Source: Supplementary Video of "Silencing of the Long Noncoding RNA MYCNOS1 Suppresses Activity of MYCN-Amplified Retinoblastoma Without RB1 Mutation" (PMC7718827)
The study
The authors use short hairpin RNAs to silence the long noncoding RNA MYCNOS1 in human retinoblastoma cells, and test what this does to the MYCN protein and to cell behaviour, gene expression and drug response.

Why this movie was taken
It is part of the live-cell imaging of cultured RB170 cells, patient-derived retinoblastoma cells with MYCN amplification and no RB1 mutation (the cell line is taken from the text; the video caption does not name it). Three panels side by side, labelled in the frames: sh-NC (non-targeting control hairpin), sh-A and sh-B (two independent hairpins against MYCNOS1). Green is most likely ZsGreen, the fluorescent marker carried by the hairpin vector; it marks cells carrying the vector and is not a readout of MYCNOS1 or MYCN. Grey is transmitted light. Images were captured every 3 h over 120 h. No clock or scale bar is visible in the frames supplied; the scale is not given.

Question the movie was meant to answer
Do the shape, movement and contacts of the cells over time differ between the control and the two MYCNOS1 hairpins, and if so how?

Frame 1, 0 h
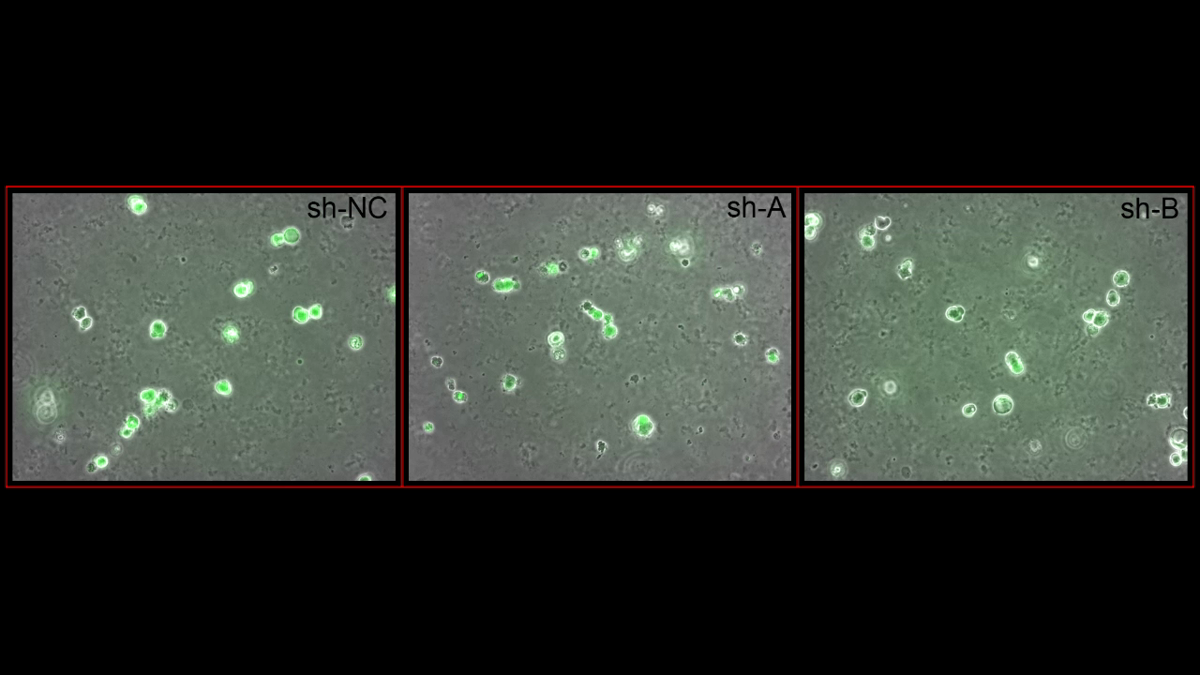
These are retinoblastoma cells, retina-derived tumour cells that carry extra copies of MYCN while keeping RB1 unmutated, so excess MYCN, a transcription factor promoting growth and proliferation, probably drives them. MYCNOS1 is transcribed antisense to MYCN at the same locus, and work in other MYCN-amplified tumours links such antisense transcripts to MYCN expression or protein stability. Each hairpin is processed into a small RNA that guides cleavage of its target; sh-A and sh-B should lower MYCNOS1, while sh-NC controls for the vector. The experiment asks whether that loss alters how cells hold their shape, move and adhere. Retinoblastoma lines usually grow as round, loosely attached or floating cells and clusters.

At the start all three populations fit that description: cells are mostly round and phase-bright, as singles, pairs or short chains, with no obvious spreading or long processes, so adhesion to the substrate is probably weak. Some sit out of focus, perhaps floating above the others. In sh-A, a short chain joins ZsGreen-positive cells to a small, dark, shrunken body, probably a dying cell or remnant. ZsGreen marks vector carriers in every panel; its weaker signal in sh-B says nothing about knockdown. No clear hairpin-specific difference in shape or contact is visible yet.

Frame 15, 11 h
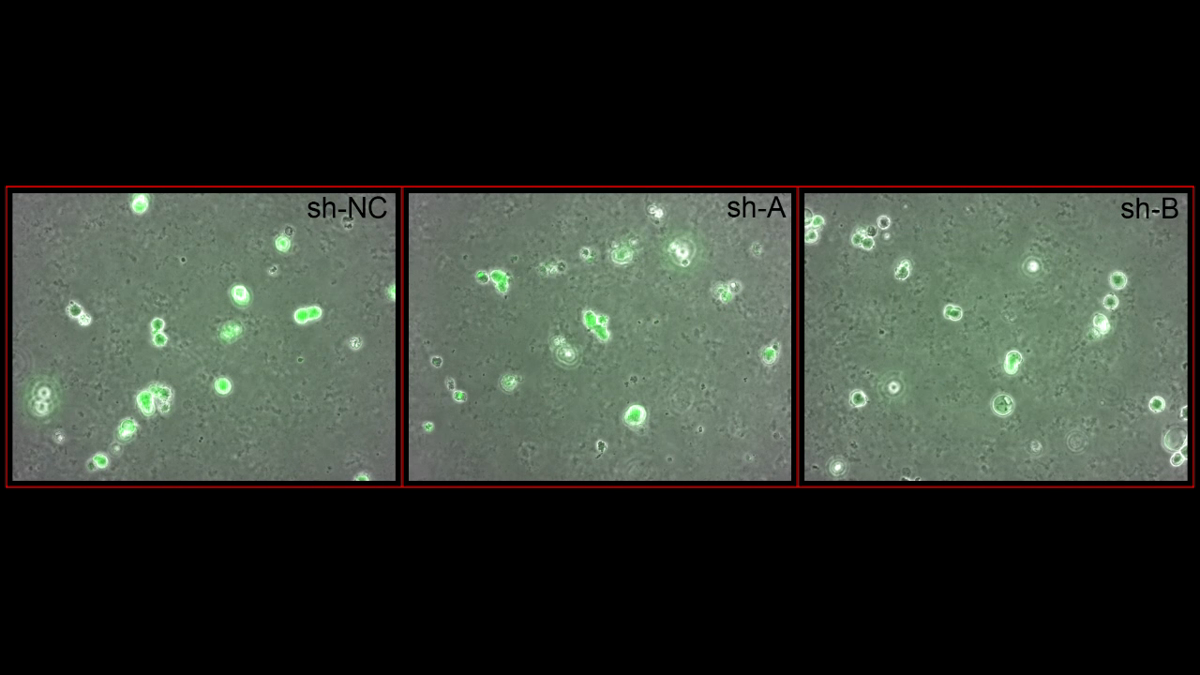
The cells reposition and tighten their contacts in all three populations, while at least one dies by swelling. In sh-A, the short chain bends at about 4 h and folds into a compact V by 6-7 h, as would happen if cell-cell adhesion, probably cadherin-based, and cortical tension outcompete weak substrate attachment. The dark body at its end moves with the chain, then is no longer separate, so my earlier reading of it as dying is unproven. Grip is not absent everywhere: a small ZsGreen-poor sh-A cell turns into a pointed spindle at 2-4 h and by 6 h has joined the ZsGreen-positive cell beside it, probably by crawling there. The nearby pair turns and one cell gains defocus rings, suggesting it is lifting off.

In the control, one cell of a pair swells and pales, then by 6 h only a small dark remnant is left, as expected when a dying cell takes up water and its membrane bursts. Two other neighbours draw into a tight pair, and one single cell becomes two by 11 h, probably by division. In sh-B, a small cell leaves the field, probably drifting. Contact tightening also occurs in the control, so it cannot be credited to MYCNOS1 loss.

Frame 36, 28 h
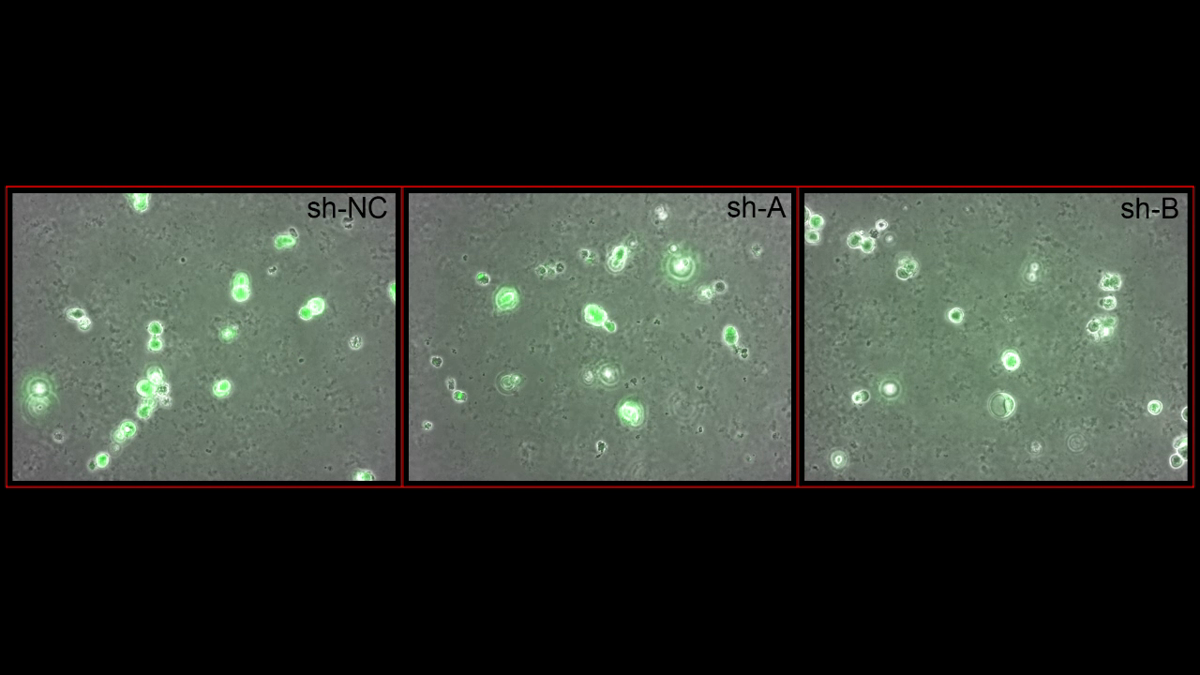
Contacts keep remodelling and no cell spreads flat, but one sh-A cell now travels. The ZsGreen-positive cell joined earlier by the spindle-shaped one moves about two cell diameters between 13 and 28 h, towing a tail of dark fragments; small remnants around it stay put, so it is probably crawling rather than carried by flow. The central sh-A cluster puts out a thin dark process at 20-22 h that is gone by 23 h, probably a transient protrusion, and shows a small ZsGreen-positive lobe at 28 h. A lobed sh-A body, probably a pair, shows a cleft at 16-17 h, then rounds up from 22 h with defocus rings. The large sh-A cell stretches and turns bilobed before rounding by 25 h; division with stacked daughters or a reversible shape change would both fit.

Cells probably divide in the control, where a single becomes a doublet by 16 h, and in sh-B, where a defocused single is two by 18 h and a large round cell is two by 25 h. Also in sh-B, a pale cell swells around a clear compartment that squeezes its cytoplasm into a crescent from 16 h, as a giant vacuole or membrane blister would. One such cell is too few to assign to MYCNOS1 loss.

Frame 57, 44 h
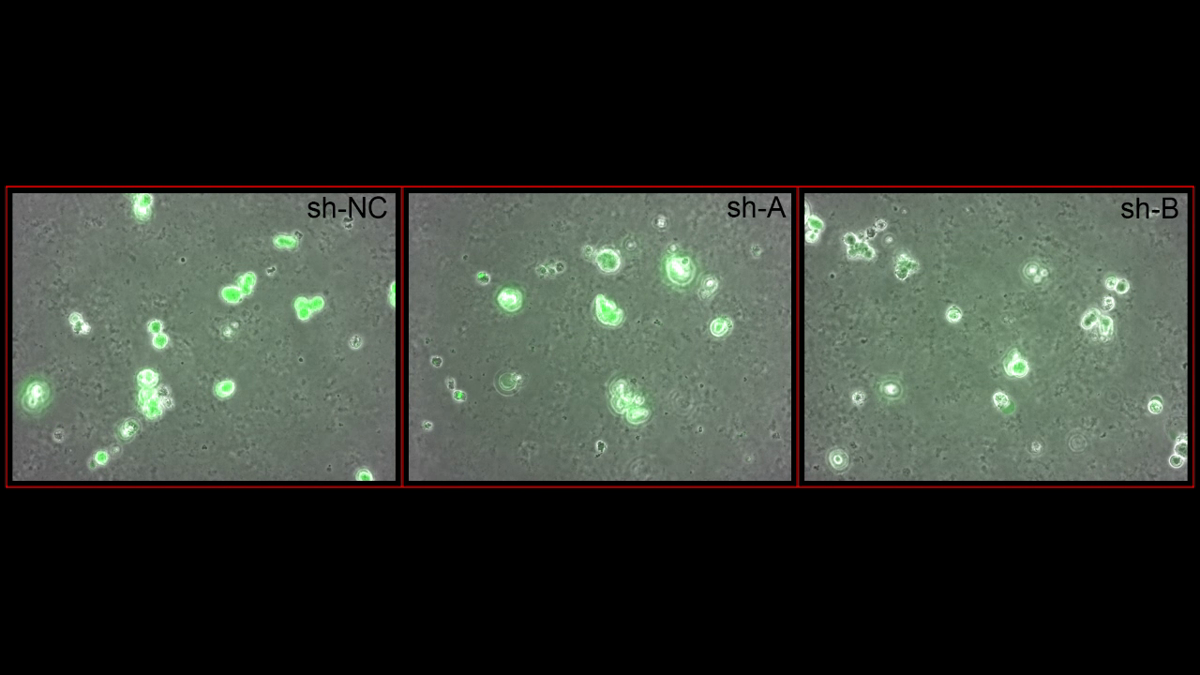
Free cells and clusters now meet and join, showing that these loosely anchored cells still travel far enough to make new contacts. In sh-A, two faint, defocused cells, which have come about three cell diameters since the start, touch a ZsGreen-positive neighbour by about 33 h and form one irregular cluster with it by 36 h, probably through drift or weak crawling followed by adhesion. The travelling sh-A cell stops at about 37 h, and its tail of dark fragments draws in until little is distinct at 44 h; adhesion, engulfment or overlap would all fit. The small lobe on the central cluster becomes two by 30 h and merges back by 36 h. Lasting hours, it was more likely a small cell or cell fragment than a single bleb, which normally retracts within minutes.

In the control, two ZsGreen-positive bodies gain lobes from 35-37 h, perhaps by division, while a weak cell shrinks to small remnants, suggesting death. In sh-B, the vacuolated cell collapses at 35-37 h to a small bright granular body, and a ZsGreen-filled disc appears beside it from about 40 h, as expected when a failing cell sheds or leaks cytoplasm; the defocused sh-B pair becomes three by 44 h. Joining is clearest in sh-A, but one event cannot establish a MYCNOS1 effect.

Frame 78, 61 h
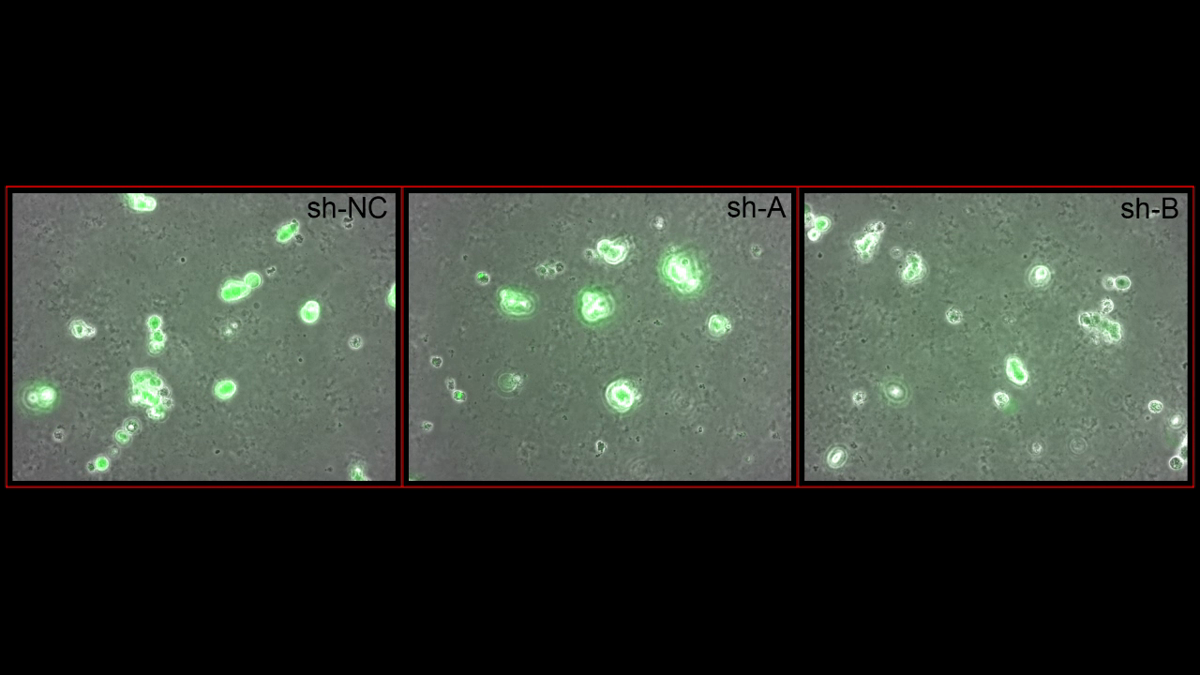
Compaction now dominates in sh-A: loosely joined cells pull into rounded, spheroid-like bodies, as expected when cadherin-type adhesion and cortical tension (probable, not shown) minimise exposed surface. The ragged lower cluster loses its separate lobes over about 14 h and is nearly round by 58 h. The large upper cluster meets a paler neighbour at about 49-55 h and has absorbed it into one outline by 58 h, a second joining event within this interval's reach of weakly held cells. The central cluster keeps changing outline, then gains a broad halo, suggesting it thickens or lifts.

The control compacts too: its three-lobed ZsGreen-positive body becomes one smooth oval by 51-54 h, as either three cells pressed together or reversible lobing would look. One of the two daughters born by 11 h becomes two cells at about 56 h, probably a second division some 45 h after the first. The control's largest cluster becomes more knobbly, perhaps through division or blebbing. In sh-B, a group becomes pointed and elongated while another stays ragged. Two sh-B cells lose most of their ZsGreen within a few hours, one of a doublet at 46-51 h and an isolated single at 49-56 h; such a stable protein should not vanish so fast by silencing, so their membranes probably leaked. The two hairpins do not yet share a distinct phenotype.

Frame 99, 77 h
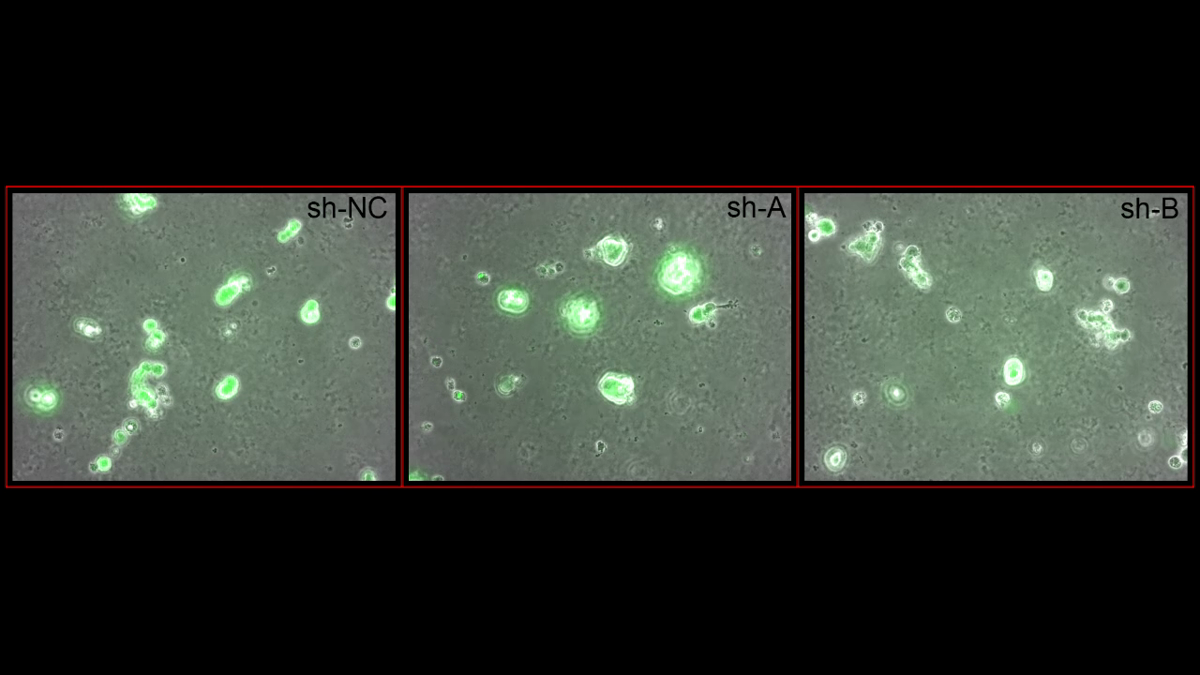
A small ZsGreen-positive sh-A cell or group, the one that travelled earlier, becomes active again and extends long, thin processes. It is rounded at 66 h and shows a fine spike by 68 h; at 70-72 h it tapers and a fine dark process, over a cell diameter long, spans the gap to the large upper cluster. By 73-75 h the body has moved up to that cluster, and by 77 h it is lobed, with a long, branched-tipped process on its opposite side. The body moving the way its process pointed suggests a protrusion that grips and pulls, probably actin-based, perhaps with microtubules; a neurite-like extension is possible, but differentiation is not shown. Weak anchorage is therefore not uniform.

Swelling death recurs in both other readings of these cells: a round control cell balloons and dims at 63 h and by 65 h is a small dark remnant, and a pale, ballooned sh-A cell starts to collapse at about 73 h. Rupture is thus not hairpin-specific. In sh-B, the ragged cluster is smooth by 66-69 h, breaks into distinct round cells at 70-72 h and is merged again by 73 h, as brief loss of compaction or rounding for mitosis would do. The control's largest cluster opens into a curve, so loosening is not hairpin-specific either.

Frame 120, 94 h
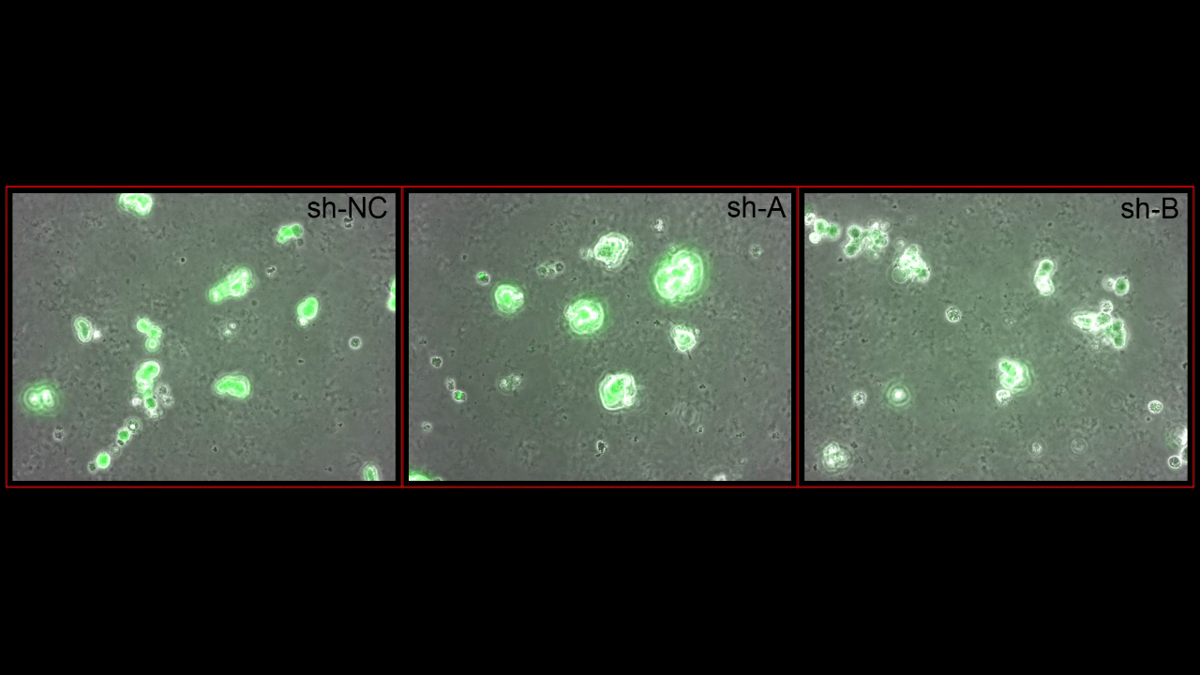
In sh-A, the protruding cell or small group cycles between extending and withdrawing processes. Its long process is gone by 80 h, leaving short spikes at both ends. A new one reaches away from the large cluster at 85 h, has a thick, tapered base at 87-90 h (perhaps a second, spindle-shaped cell moving out along it), and is withdrawn by 92 h; fine processes reappear at 94 h. The body follows, ending about one and a half cell diameters from its 77 h position on the side the new process pointed. This suits exploratory, actin-driven protrusion with traction better than a stable neurite. The lower sh-A cluster rounds by 82-85 h, then becomes lobed again, so its compaction is reversible. A small, pale, ZsGreen-poor lobe stands out at the edge of the central cluster from about 87 h.

In sh-B, contacts loosen: a smooth oval body opens into a lobed chain by 85-88 h, then partly regathers, while an upper cluster spreads into lobes. Another cluster carries a pale, smooth ballooning body from about 82 h, resembling the swollen cells that burst elsewhere. A compact oval body resolves into several small round ones by 89-92 h, probably through division. The control's largest cluster gathers by 82 h and others elongate. sh-A's rounded clusters and sh-B's ragged ones still give no shared MYCNOS1 phenotype.

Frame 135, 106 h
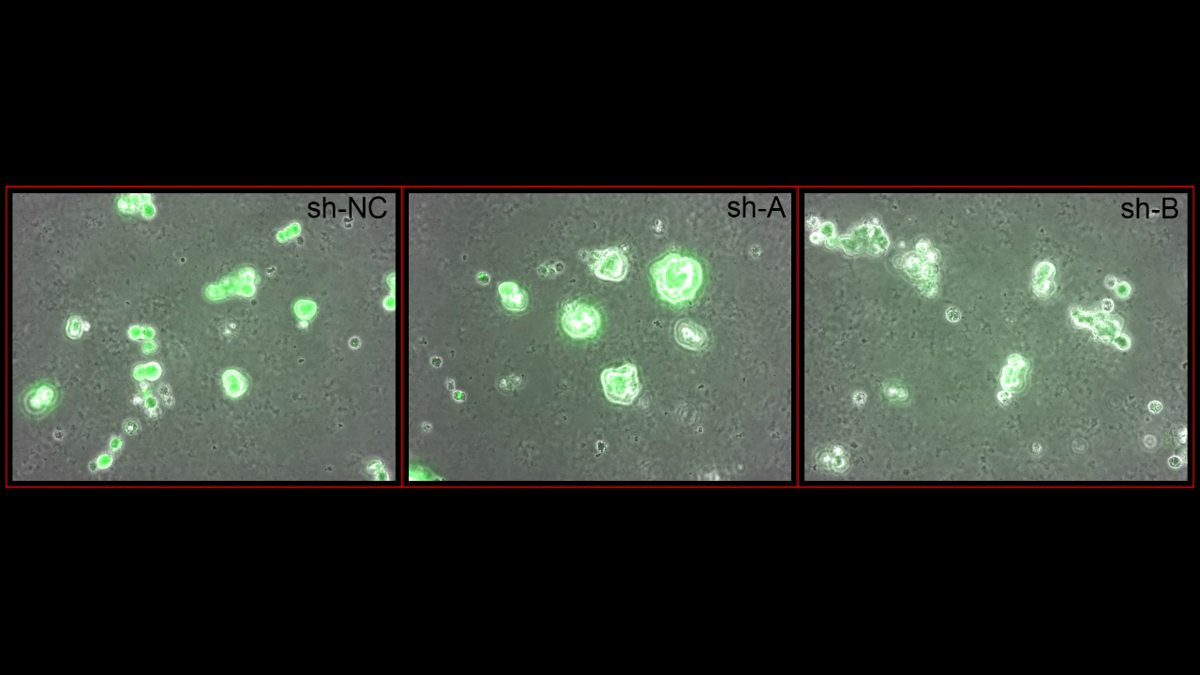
In sh-A, the protruding cell or small group stops probing and lets go. Its fine processes are gone by 96 h, and by 99 h it is a smooth oval with defocus rings, a state it keeps to 106 h. That fits collapse of its actin-based protrusions and loss of grip, so it probably lifts off, and it weakens a neurite reading further. Its larger neighbours keep tightening: the big cluster goes from a clefted oval to nearly round by 99 h, and the central one indents at 96–98 h, then closes again. The upper cluster sheds or gathers small granular bodies at one edge, perhaps blebs or dying-cell remnants.

In sh-B, two neighbouring groups join by about 99 h, yet the result stays an irregular, knobbly chain, and other clusters elongate with individual cells still distinct. Control cells do both: one oval body rounds up by 98–99 h, while nearby doublets stay separate. Rounder sh-A clusters and looser sh-B chains therefore still show no shared MYCNOS1 effect.

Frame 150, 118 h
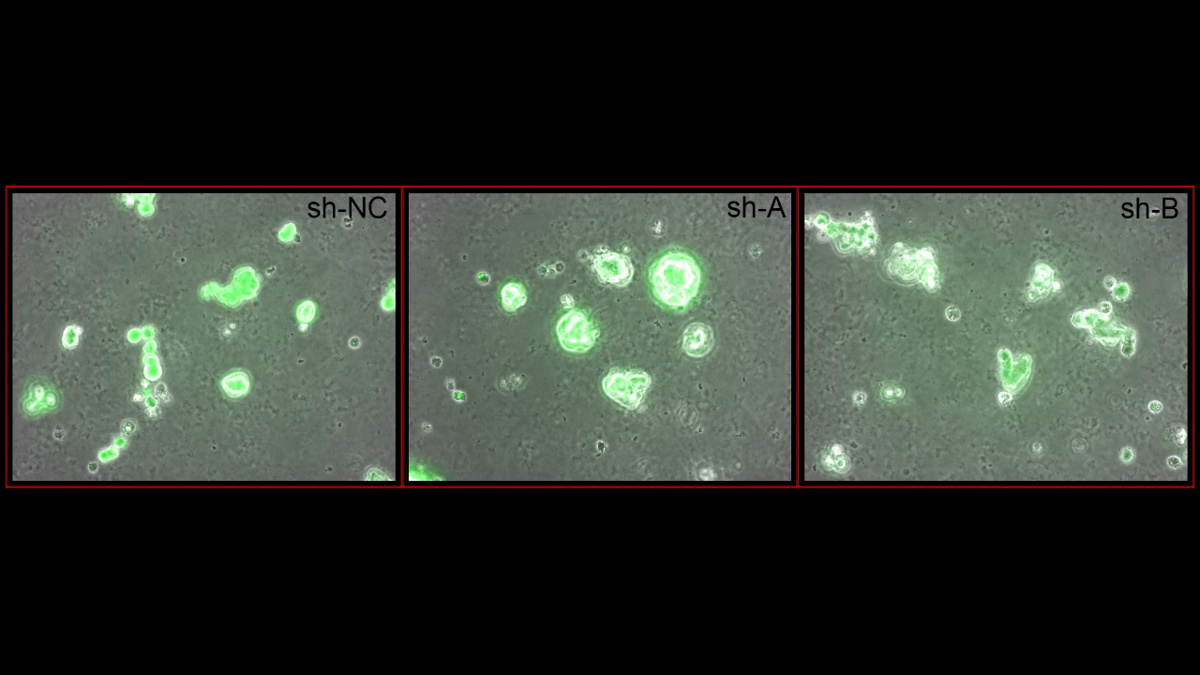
Clusters keep reshaping to the end without settling into a fixed form. In sh-A, the central cluster lets go of the small, pale, ZsGreen-poor body that has sat at its edge since about 87 h: still attached at 110-112 h, it stands apart by 113 h and stays behind, granular, as the cluster shifts away. After a day at the surface it was probably a dying or weakly held cell rather than one newly extruded. The largest cluster points outward at 110-114 h, then rounds again by 115 h, as cortical tension would restore it, while the lower one becomes deeply lobed. The formerly protruding cell or group grows no new processes.

In sh-B, the upper groups draw in their extensions, but another body opens into a V and an oval one turns ragged. In the control, one round cell becomes a doublet at 113 h, probably by division, a row of three joins the body below it into a chain by 115 h, and another small group rounds up by 118 h. Joining, compaction and loosening thus occur in all three populations; rounder sh-A clusters and rougher sh-B ones remain differences between single fields, not a demonstrated MYCNOS1 effect.

